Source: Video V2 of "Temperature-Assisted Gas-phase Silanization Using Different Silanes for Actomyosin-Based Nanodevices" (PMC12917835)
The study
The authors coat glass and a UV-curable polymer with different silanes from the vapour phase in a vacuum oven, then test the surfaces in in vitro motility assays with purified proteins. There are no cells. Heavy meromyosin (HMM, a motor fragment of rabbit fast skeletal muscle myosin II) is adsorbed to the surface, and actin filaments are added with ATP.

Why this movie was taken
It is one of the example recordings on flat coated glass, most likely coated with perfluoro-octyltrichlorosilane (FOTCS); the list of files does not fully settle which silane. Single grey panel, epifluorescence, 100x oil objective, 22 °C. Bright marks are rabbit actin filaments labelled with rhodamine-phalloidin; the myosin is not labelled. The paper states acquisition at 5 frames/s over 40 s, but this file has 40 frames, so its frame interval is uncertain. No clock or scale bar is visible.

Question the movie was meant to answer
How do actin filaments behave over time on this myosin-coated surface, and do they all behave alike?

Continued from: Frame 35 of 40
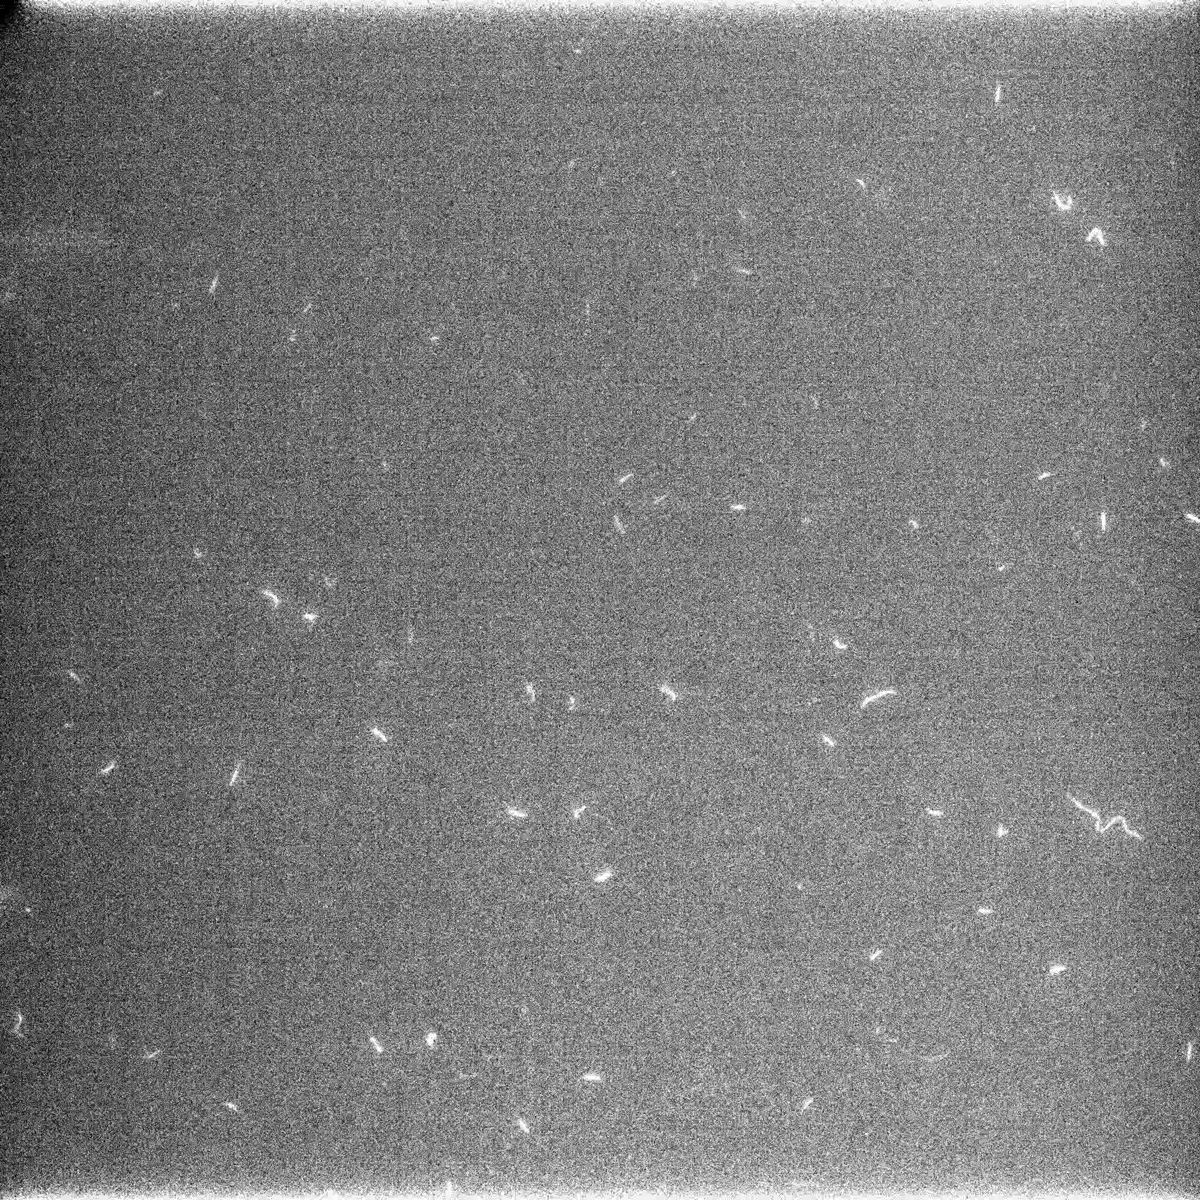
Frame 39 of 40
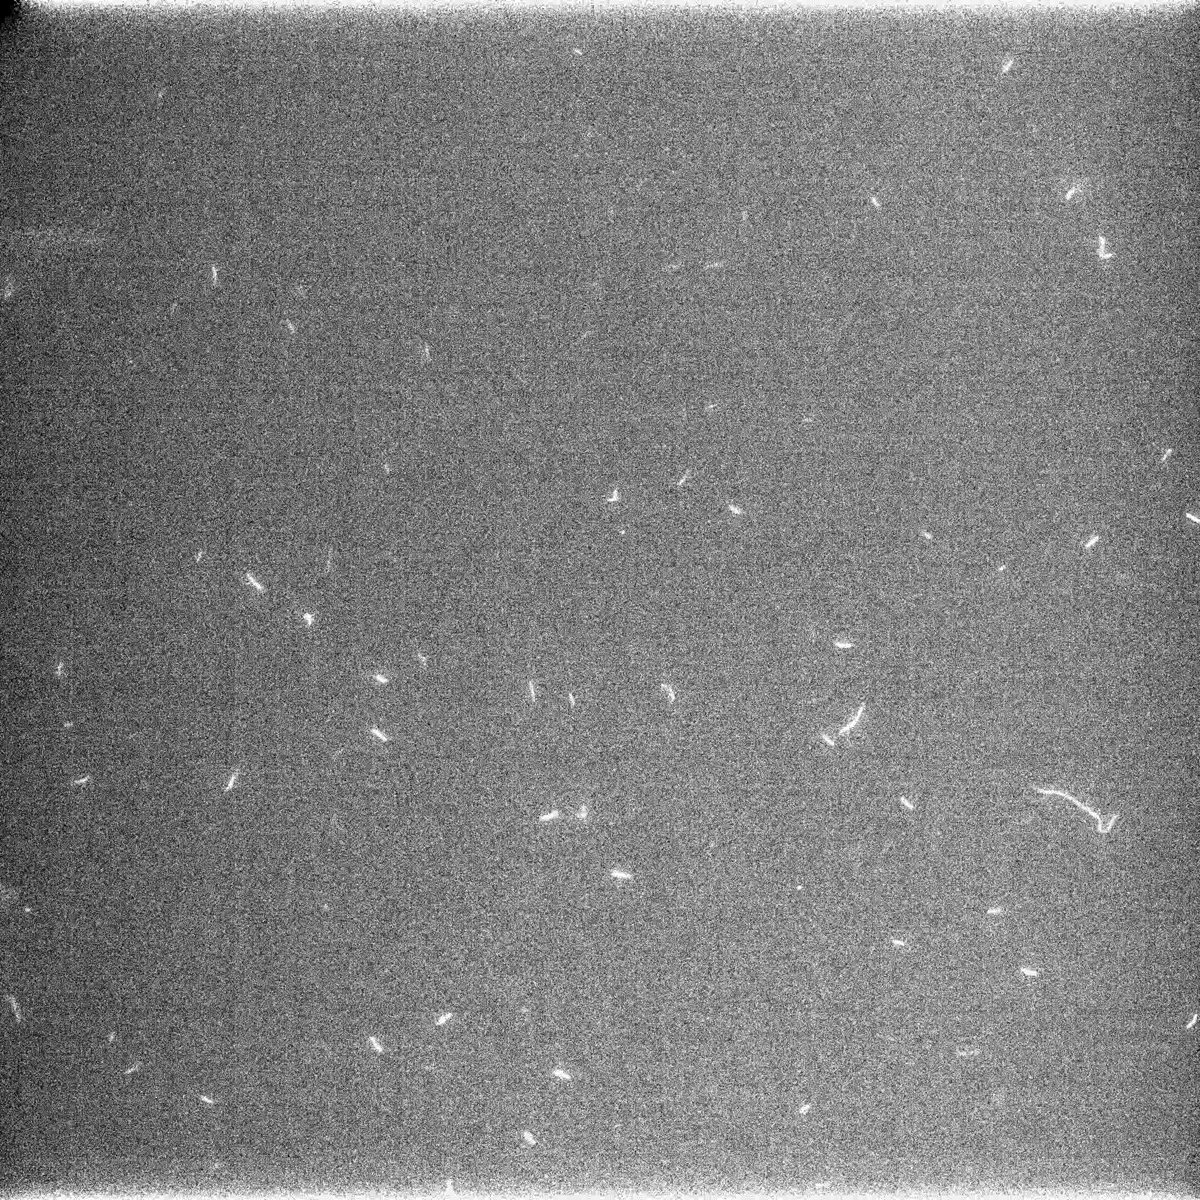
The HMM layer goes on propelling its longest filament, showing that the release restored lasting sliding. The right-edge filament's tip advances steadily and its body runs nearly straight, while the rear feeds through the old zigzag until only a hook remains. It covers about the same ground as nearby short sliders, so the hold probably left no lasting drag. The central slider bends sharply onto a new heading, its tip nearing a fixed short filament.

Below the hooked filament, its neighbour unfolds from the inverted V to nearly straight, then bends into an L with little net travel, fitting repeated release and recapture at its front. It is now held close to where the short filament had been held at the start, although it slid over that place freely earlier. The hooked filament collapses into a compact rod with a faint halo, still in place.

A short filament left of the right-edge one fades and vanishes, probably detaching; another lands at left and hardly moves. Movers and held filaments still coexist near the movie's end, favouring local differences in attachment over falling ATP.

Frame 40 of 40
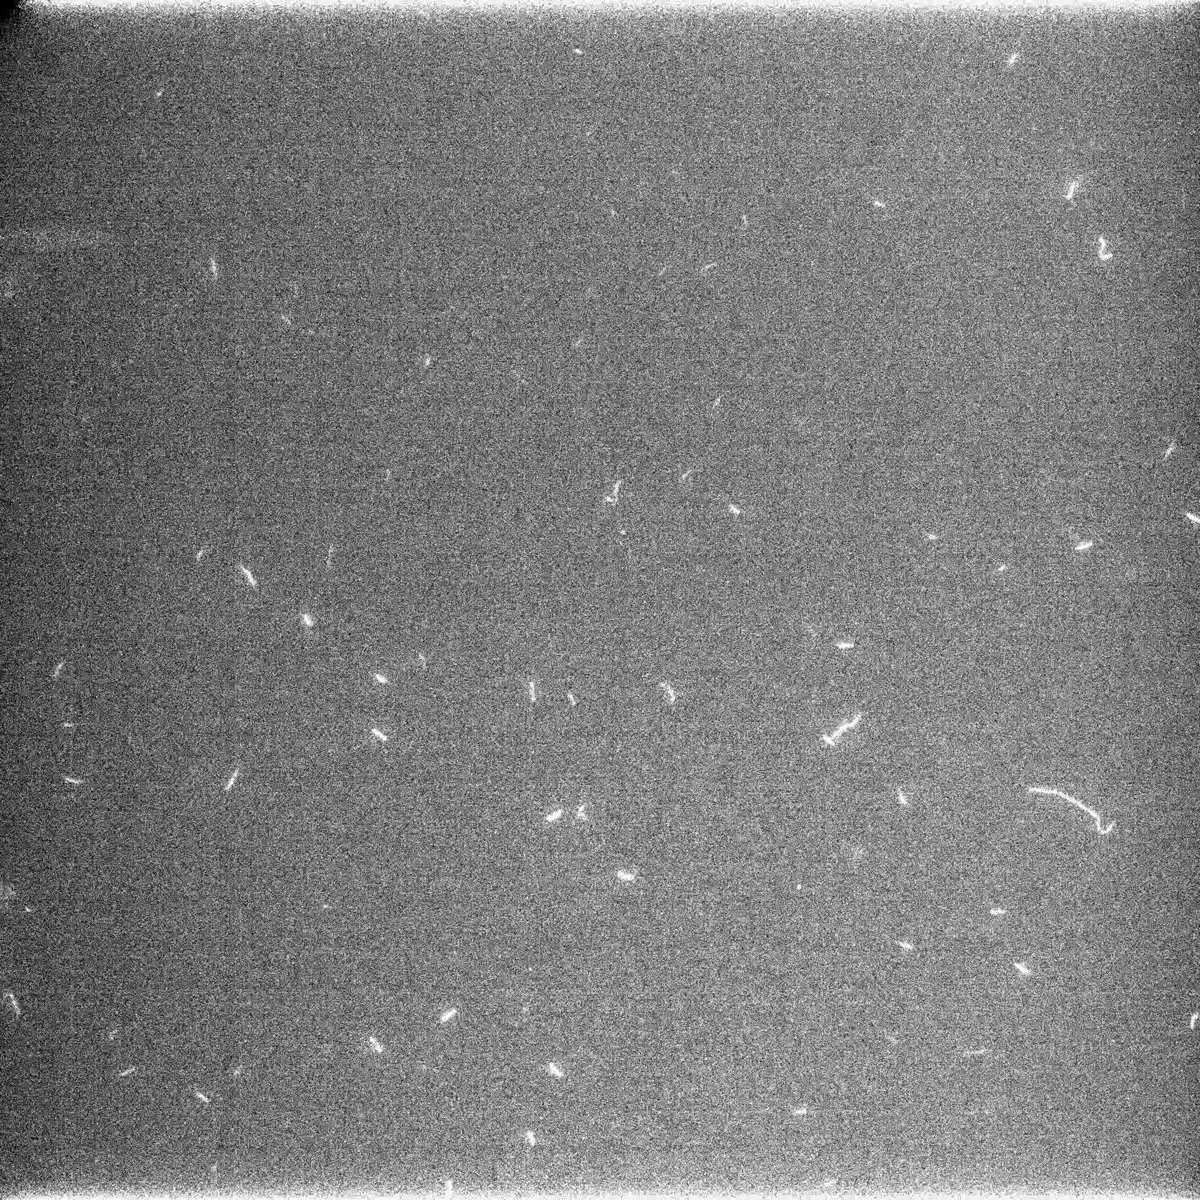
The HMM layer keeps propelling actin to the last frame, and over this single step it brings the central slider into contact with the fixed short filament ahead of it. The slider's tip now touches or overlaps that filament, which seems to stay put. An earlier slider ran over a similar held filament, which shifted at contact and was gone once the slider had passed, but here the movie ends before the outcome is visible.

The long right-edge filament advances along its path with its rear still hooked, moving about as far as short sliders heading in various directions. That again fits detachment-limited motor speed rather than drift. The hooked filament straightens slightly, and its neighbour below bends from an L into a hook, both without net travel, so local contacts probably still hold them while heads or thermal motion reshape the free parts.

The filaments therefore do not behave alike: some slide, some stay fixed, and others alternate between holding and release. Unequal attachment probably explains this, but unlabelled HMM cannot distinguish non-cycling heads from direct sticking to the coating.

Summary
Unlabelled HMM, held on the silanized glass, captures actin and slides it using ATP. Heads along each filament push it and hold it to a path, while the free leading tip sets the direction. Times are frame numbers because the interval is uncertain.

By frame 4 many filaments were sliding, in different directions. Long and short ones covered similar distances, which fits speed limited by head detachment. The central slider turned repeatedly but kept moving to frame 40, when it met a fixed filament. The longest filament slid in from the right edge. Its tip was held from about frame 28 to 31 while the front folded into a zigzag, began to yield at frame 32, and was sliding at full pace by frames 33–34. The hooked filament at upper right folded and unfolded in place from about frame 8. Its neighbour slid over a held short filament at frames 9–12, which shifted at contact and was gone by frame 16. The neighbour then buckled by frame 19 and alternated between release and stalling. Short filaments appeared and vanished throughout, probably landing and detaching. The typical step of the sliders was unchanged from the first ten frames to the last ten, so ATP had not run out.

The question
The movie clearly shows that the filaments do not all behave alike, but only partly shows why. Of 37 filaments or spots that could be followed through nearly the whole movie, 16 kept sliding, 10 never left their place and 11 did neither cleanly. A few of the fixed ones are point-like and could be fluorescent debris rather than actin. Sustained sliders include the central filament (frames 1, 12, 23, 32 and 40). Several short filaments stay in place across the same frames, including the one the slider finally meets. A third group switches: the long right-edge filament is propelled in frame 12, folded behind a stalled tip in frame 31 and sliding again by frame 35. The hooked filament changes shape without leaving its spot. Movers beside held filaments favour local contacts over general ATP loss. In other assays with HMM on silanized glass, heads that do not respond to ATP are known to obstruct sliding, and blocking or removing them raises the share of moving filaments (PMC6494787). Unlabelled HMM leaves the contact unknown here, and the movie alone cannot identify the silane or compare coatings.

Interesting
1. The longest filament's rear kept advancing about as fast as nearby sliders while its tip was held (frames 28–31). Buckling may shield rear heads from the load and help free the tip. I am confident of the motion, less so of the mechanism. Fast imaging with tracked curvature would test it, with buckle lengths giving rough compressive forces.

2. Two filaments near the upper right were held repeatedly, close together, and one ended held near where a third, short filament had been held in frames 1–8. A sticky patch could explain this. Against it, the same filament slid freely over that place in frames 12–15, so a defect carried by each filament, or chance, remains possible. Confidence is low with so few filaments. Mapping stall positions for many filaments, then washing and reloading actin, would show whether sites recur; labelled HMM could reveal dense or sparse patches.

3. Short filaments turned more sharply per step and their tracks ended early more often, while sliding at similar speeds: across 56 tracked sliders, turning fell with length (rank correlation −0.37) and speed showed no clear trend (0.16). Few engaged heads could explain weaker guidance and retention without slower sliding. Confidence is moderate, because position errors inflate the turning of short, dim filaments and some losses could be focus changes, bleaching or brief fading. Measuring turning and detachment against length, at several HMM densities, would test this.

